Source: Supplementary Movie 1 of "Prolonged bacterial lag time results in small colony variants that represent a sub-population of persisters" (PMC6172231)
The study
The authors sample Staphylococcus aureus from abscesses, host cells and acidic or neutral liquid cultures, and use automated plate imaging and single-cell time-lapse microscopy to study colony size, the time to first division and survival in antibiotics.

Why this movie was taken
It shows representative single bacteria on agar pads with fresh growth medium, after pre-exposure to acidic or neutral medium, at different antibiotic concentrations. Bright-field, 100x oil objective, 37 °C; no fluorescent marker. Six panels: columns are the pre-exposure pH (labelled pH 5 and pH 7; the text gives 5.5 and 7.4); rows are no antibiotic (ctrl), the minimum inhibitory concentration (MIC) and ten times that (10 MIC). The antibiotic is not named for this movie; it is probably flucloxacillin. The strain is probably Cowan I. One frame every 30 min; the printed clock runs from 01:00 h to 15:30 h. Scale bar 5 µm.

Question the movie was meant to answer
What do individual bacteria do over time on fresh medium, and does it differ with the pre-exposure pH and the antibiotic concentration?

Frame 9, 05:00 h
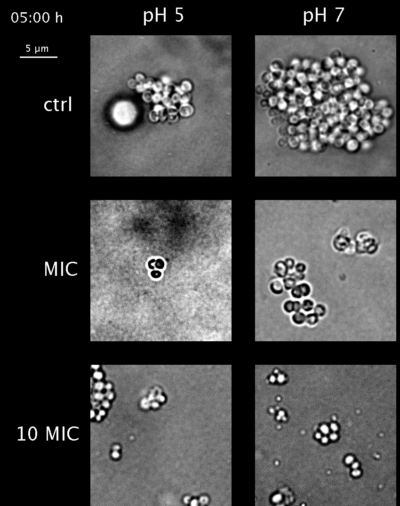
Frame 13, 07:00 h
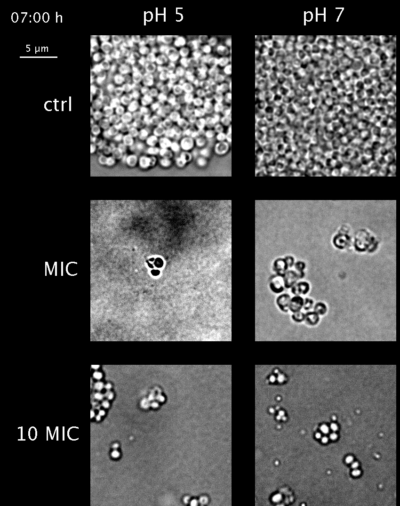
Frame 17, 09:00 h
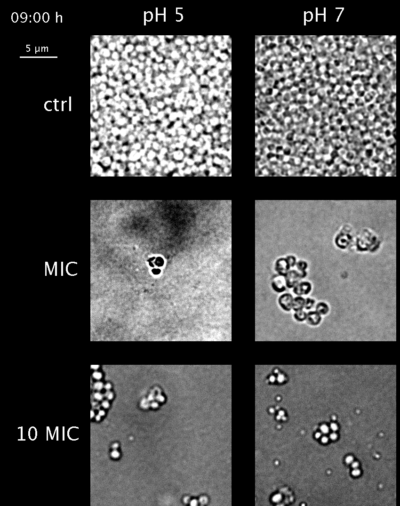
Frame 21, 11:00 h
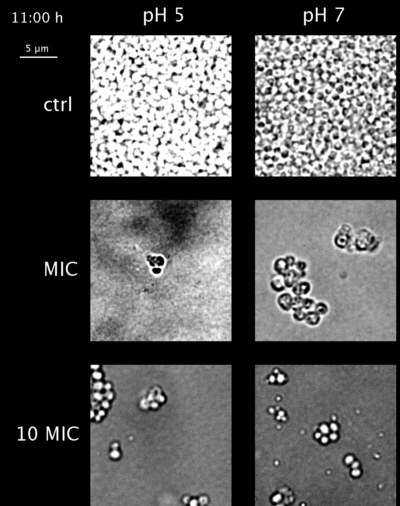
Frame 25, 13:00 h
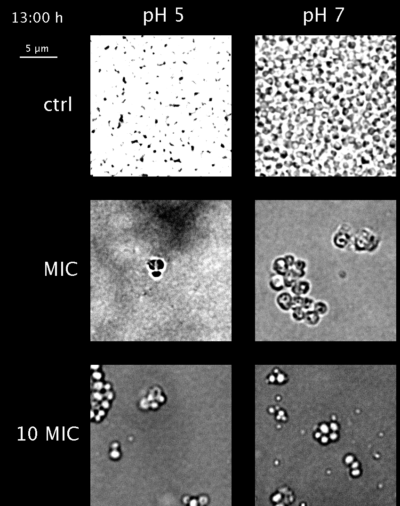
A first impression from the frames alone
Damage appears on both faces of the same newest division plane, hours apart. Seen (earlier notes): one daughter has an open outline on the side facing its sister by 5 h and breaks by 7 h. The sister stays round and dark for hours, then loses its edge and pales on the matching face between about 11 and 13 h. Established: β-lactams weaken newly made septal wall, and autolysins act there during daughter separation. Inference: both halves of one faulty septum may be weak but fail independently, so the time from bad septum to collapse would vary by hours between sisters. It is a single pair near the resolution limit, and the drug is not named.

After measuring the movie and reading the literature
Sister bacteria pale on facing sides, hours apart
In the one drug-treated pair of Staphylococcus aureus sisters that could be followed, one cell looks open toward its sister from 5 h and the other pales on the matching side from about 11 h, but no test in this movie shows that either cell leaked through a faulty dividing wall.

The tests the claim needs cannot be run on this movie: there is no leak dye, no label for new wall, no focal series and no second scorable pair. What follows concerns one pair.

An acid-exposed coccus was placed on flucloxacillin, the drug named in Fig. 4f and the supplement, at its inhibitory concentration. The upper member of a two-cell group elongates and splits sideways between about 3 and 5 h, leaving two sisters above a third cell that stays undivided.

The first reader's picture is largely visible. The left sister is a crescent open toward its partner from 5 h. The right sister has a complete dark rim in 12 of 12 frames up to 10.5 h, then a gap in 10 of 10 frames from 11 h, pointing toward the left sister and reaching 90 degrees. Its dark area falls from 60 to 41 square pixels, while its far rim changes little and the third cell stays dark.

Several measurements go against the proposed story. The left cell's break at 7 h is a one-frame gap on its upper outer side, not on the shared face. Both halves already looked like facing horseshoes before they separated. By the same measure, 2 of 13 untreated cell detections also show a rim gap, one of them 40 degrees wide and aimed at its neighbour. An open outline is therefore not by itself a hole, although the treated gap is wider and lasts. The right cell never bursts. As it pales, the left remnant's inner side darkens, so the two late changes may share a cause; yet their frame-to-frame changes run in the same direction (+0.44), which points to some shared focus or lighting flicker. Neither independence nor coupling is established. The third cell itself shrank suddenly near 6 h, so it is an imperfect reference.

I put 55% on a real, drug-related change beside the last division plane, about 35% on an optical effect of touching cells, and 12-15% on two halves of one faulty septum failing independently.

The paper reports division before lysis and counts it. All four main figures were viewed; none shows where a cell lyses or compares sisters. The nearest paper I opened reports, under oxacillin, a lysed cell attached to a living sister. Only the delayed, mirrored change in the second sister is left as new. Many treated pairs with a leak dye, labelled new wall and several focal planes would decide it.

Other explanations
Percentages overlap, since rivals 2 and 3 can share the best reading.
1. Optical: overlap, tilt or refocus of touching cells (about 35%). For: untreated cells show facing gaps, 2 of 13 detections, and bright wedges; frame-to-frame changes are shared by both sisters (+0.44); background drifts. Against: 10 consecutive frames and up to 90 degrees, against at most 40 degrees untreated; third cell and far rim stay dark.
2. One cause: the left remnant refolds or shifts at 10.5 h and alters its neighbour's image or wall (about 30%). For: timing; bright band moves from x = -2.75 to -0.25 px; opposite trends. Against: changes are not opposite frame by frame; the right cell keeps paling after the left has levelled.
3. Shrinkage of a dead or arrested cell away from its neighbour without rupture (about 20%). For: gradual, no burst. Against: one-sided, unlike the third cell's abrupt shrinkage.
4. Randomly placed leaks that happen to face each other (about 10%). For: only two sites, and a further gap on the left cell's outer side. Against: both main gaps point at the sister.

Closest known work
Nearest: PMC7187620 (opened, passages). Oxacillin-treated S. aureus has abnormal septa, and lysed sle1 cells are 'typically observed in daughter cell pairs, where the lysed cell is attached to a living cell'; septal changes are milder in wild type. Same: beta-lactam, one sister lysed beside the other. Differs: MRSA mutant, still images. Left as new: only the later, mirrored paling of the second sister, in one pair.
PMC6760813 (opened, passages): clpX cells rip at the tips of incomplete septa; no drug needed, and oxacillin prevents it.
PMC12443321 (opened, passages): a nick at the septum with DNA dispersal without CxaR; penicillin reduces lysis.
PMC12818397 (opened, passages): Atl in beta-lactam killing; no sister geometry in those passages.
PMC98950 (Giesbrecht 1998): not readable, a lead only.

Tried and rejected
Whole-field defocus as sole cause: third cell and outer rim stay dark. Repeated frames: none by frame differences. Polar fit at frame 26 failed and was redone on the registered stack. Opposite-sense brightness as proof of coupling: not supported frame by frame (+0.44). Automatic scoring of the neutral MIC panel: filled with detections on the panel border, so not counted. 10 MIC acid panel: different focal appearance, no facing-side paling resolvable.

